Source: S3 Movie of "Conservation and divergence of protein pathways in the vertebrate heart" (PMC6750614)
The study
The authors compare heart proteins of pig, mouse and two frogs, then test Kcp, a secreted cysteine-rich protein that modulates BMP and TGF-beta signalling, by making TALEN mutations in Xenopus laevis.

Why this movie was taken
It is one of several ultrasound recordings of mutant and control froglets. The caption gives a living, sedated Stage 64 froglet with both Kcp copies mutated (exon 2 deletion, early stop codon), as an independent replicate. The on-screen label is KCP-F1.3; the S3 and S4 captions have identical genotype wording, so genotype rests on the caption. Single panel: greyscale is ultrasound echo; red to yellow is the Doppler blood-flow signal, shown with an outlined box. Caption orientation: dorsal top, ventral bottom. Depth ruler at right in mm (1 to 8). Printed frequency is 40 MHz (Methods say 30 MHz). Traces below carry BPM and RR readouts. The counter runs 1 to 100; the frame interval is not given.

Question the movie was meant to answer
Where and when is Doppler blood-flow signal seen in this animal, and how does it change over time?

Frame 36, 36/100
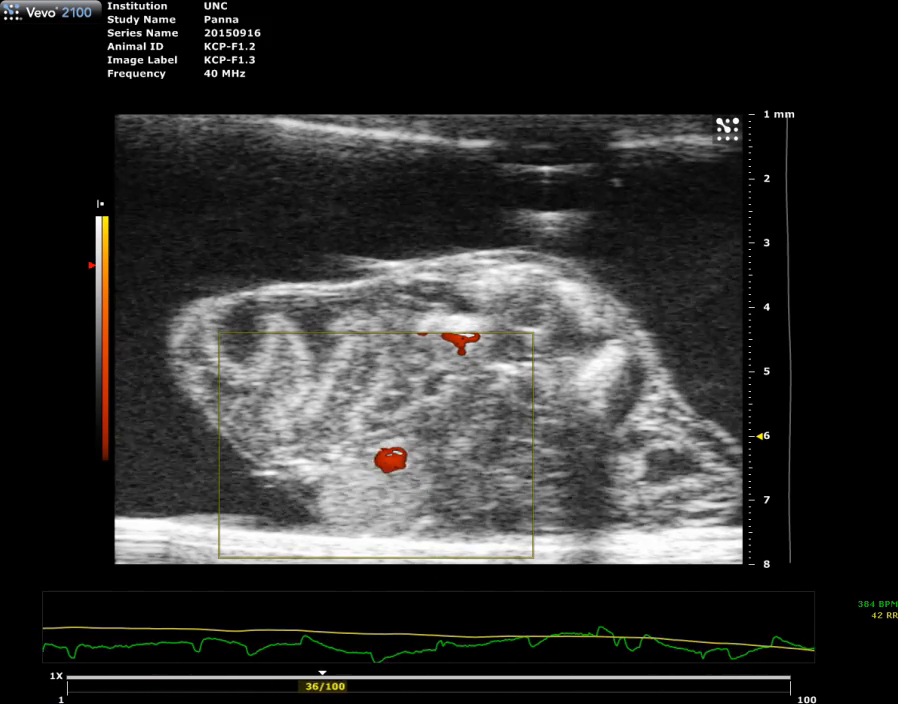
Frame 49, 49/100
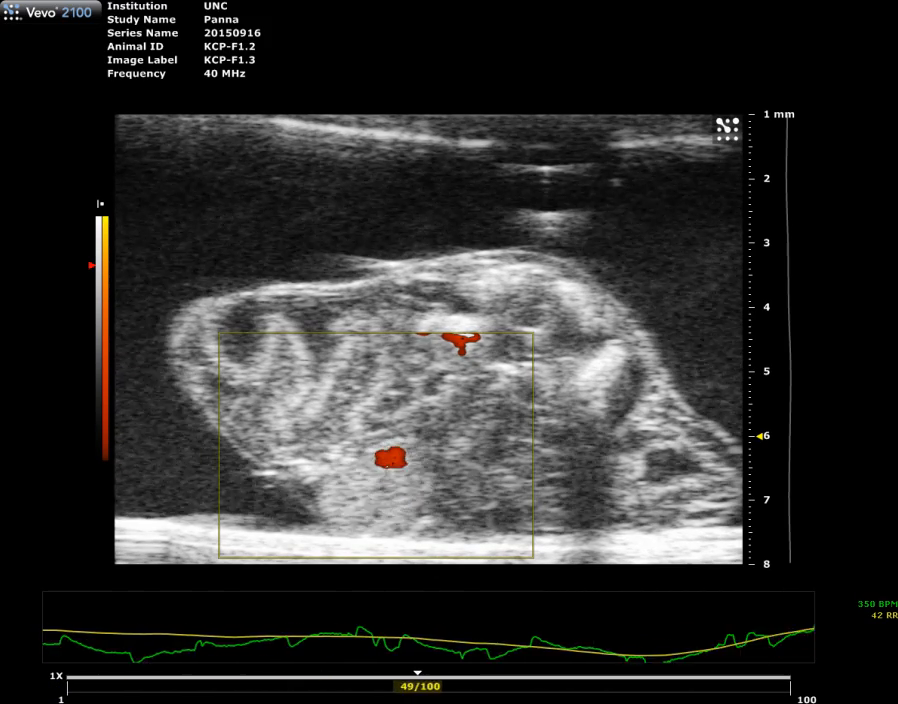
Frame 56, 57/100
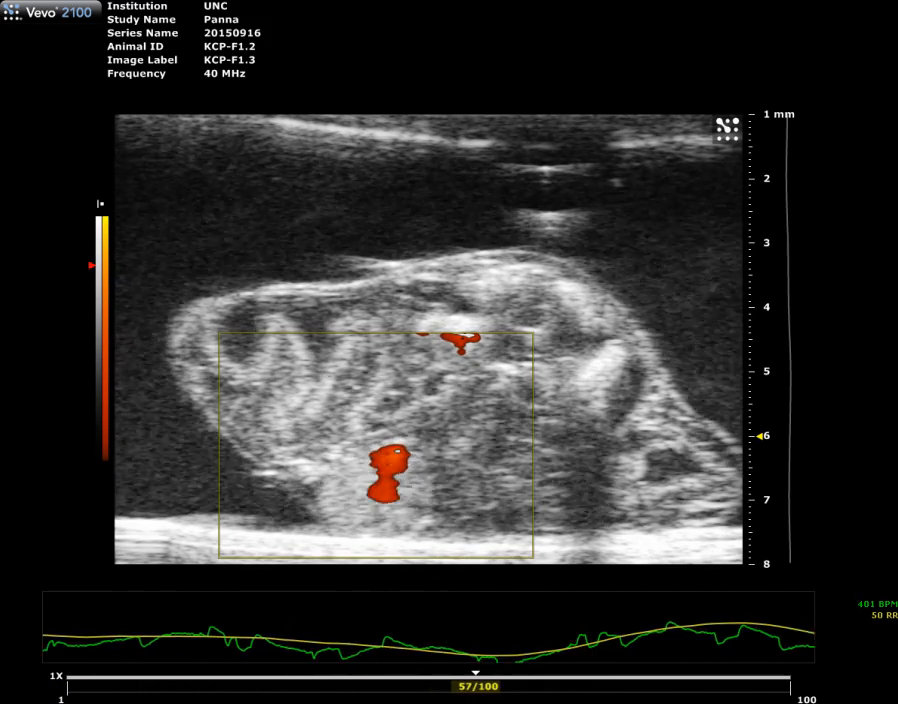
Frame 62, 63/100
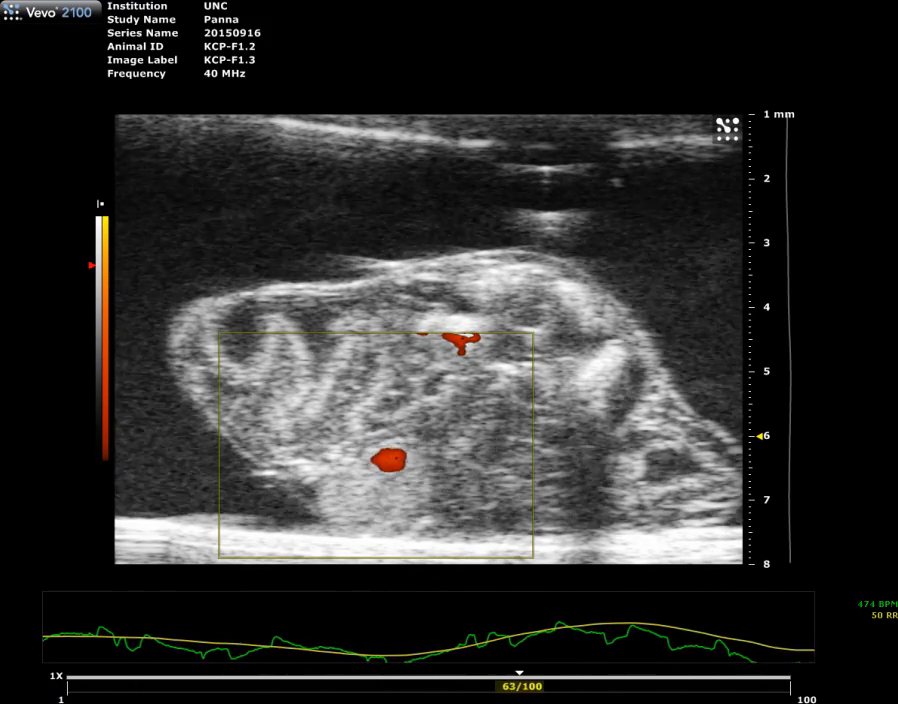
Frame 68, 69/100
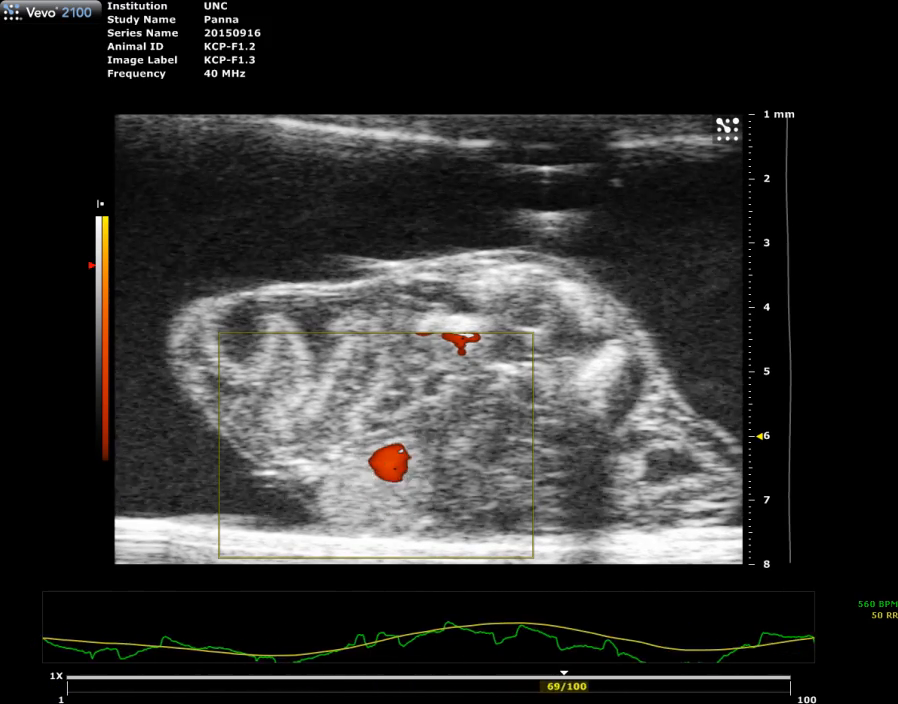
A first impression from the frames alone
Peak flow shape seems to alternate from beat to beat. Frames: beats 3, 5 and 7 (clocks 31, 58, 85) peak with a flared core or sideways arm above a narrow deep lobe. Beats 4, 6 and 8 (clocks 43-45, 70-72, 97) show a tilted column or broad oval without an arm. Beat 2 (clock 17) is also oval, and beat 1 (clock 3) is waisted. Full-depth flow at 3, 16, 30, 43, 57, 70, 84 and 97 has spacing that alternates 13 and 14. Inference: a period near 13.4-13.5 counts samples alternate beats about half a count apart, so a very brief sideways-flow phase could be caught only on every second beat. True beat-to-beat alternation of ejection or filling is the more interesting reading. The notes treat all beats as the same. If sampling explains it, odd and even beats can be interleaved to give about twice the time resolution of the surge.

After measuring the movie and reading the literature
Odd-even blood-flow shapes, probably a frame-timing effect
In one sedated froglet captioned as a mutant, the blood-flow patch grows a large sideways arm in 4 of 4 odd-numbered heartbeats and 0 of 4 even-numbered ones, but a beat lasts 13.5 picture counts, so the recording samples odd and even beats half a count apart and may simply catch one very brief flow event every second time.

The deciding test, a faster or longer recording, is not available, and the simplest prediction of pure sampling, one smooth curve, fails near the surge. The conclusion is therefore a leaning.

The ventral flow site pulses every 13.5 counts. At each surge a compact patch lengthens into a deep lobe. In 4 of 4 odd beats its upper part also flares sideways, at clocks 4, 31, 58 and 85, exactly 27 counts apart; in 0 of 4 even beats is the arm comparable (24-49 against 3-12). The deep lobe is larger in odd beats at 7 of 7 steps, by 21.7% after removing a slow decline. The alternation is real in the pixels of this one movie.

With 13.5 counts per beat, even beats are sampled half a count away from odd ones throughout. A flow phase shorter than a count would then be caught on alternate beats. Several results favour this. After the surge, odd and even beats share one curve. Odd subharmonics are flat, as a one-slot impulse gives. A single repeated beat with a brief component fits as well as any odd/even model in 5 of 5 features, and better than alternation lasting 0.9 count or more, clearly so for the arm. Uncoloured heart tissue shows the beat strongly but has little two-beat component; an added 10% alternation would have been obvious. That limits wall-motion alternation, not a brief change of flow. S1, the one other testable movie, shows no alternating peaks, but in another plane.

Other results go the opposite way. Even frames half a count before the arm have less deep flow (73-102) than odd frames on both sides (127-196). Even frames on both sides of the arm resemble each other far more (82) than the odd frame between (about 180). Total flow in the surge frames is 4.3% higher in odd beats (p=0.029). One curve must therefore change and return within a count. Two quick jets would do that; so would true alternation. Because the two-beat cycle never slips, these cannot be separated here.

I put sampling at 65% and true alternation of a brief phase at about 27%. Interleaving beats for finer timing looks safe after the surge and unproven within it. The source passages and Fig 6D report only reduced flow. Doppler alternans is known in human heart failure, where flow strength alternates. Shared IDs in S1 and S3, and S5/S6 screen labels contradicting their captions, argue against any genotype claim.

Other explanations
1. True beat-to-beat alternation of a brief flow phase, about 27%.
For: the zigzag, the 7 of 7 deep-lobe steps, and a full deep lobe lasting two frames in odd beats but one in even beats.
Against: near-equal total flow, no clear alternation of tissue motion, worse fit when sustained for 0.9 count or more. A briefer version is indistinguishable from sampling here.

2. Alternating beat interval, about 3%. Extra even-beat shift is 0-0.3 count depending on feature (outside the surge up to 0.4 for width), and adds nothing once a local difference is allowed.

3. Display or scanner artefact other than sampling, about 5%. Arm frames fall on even and odd clocks (4, 31, 58, 85), the pattern spans missing count 53 and survives thresholds. Line-by-line colour acquisition may still distort shape (inference, untested).

4. A Kcp-specific effect: untested. One animal, no control movie in the same plane.

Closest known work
Nearest opened: PMC11542333 (keyword passages), Doppler alternans in one patient with severe left ventricular dysfunction. Same: beat-to-beat variation in Doppler flow. Differs: human heart failure, strong and weak flow; here flow shape alternates with total differing by about 4%, and sampling is not excluded.
PMC12500491 (keyword passages): pulsus alternans in 16 patients, strong/weak contractions; no clear wall-motion alternation here.
PMC13570341 (keyword passages): contrast ultrasound in anesthetized Xenopus laevis, 42 beats/min; retrieved passages do not report alternation.
PMC7720908 (abstract only): temporal aliasing in imaging of dynamic samples; same principle, other modality.
PMC6750614: source.
Left as new, if real: alternation of flow shape in a frog heart. Searches found no such report, but they cover titles and abstracts of open papers only.

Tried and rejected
- Phase drift as a separator: too little drift in eight beats.
- First model fit: the alternation optimiser stuck at its start values; redone.
- Alternation beating a smooth curve by 5-22 log units: not proof, because a brief single curve does equally well.
- Earlier deep-lobe window held 7 odd-beat but 6 even-beat frames; replaced by matched four-frame sums.
- Alternating interval: not needed.
- Whole-field greyscale power at 27 counts: not specific; slow drift gives larger peaks at 36, 54 and 108.
- S2 fits two periods better (33.1, R2 0.615, against 16.8, 0.531), but its trace is irregular; no claim.

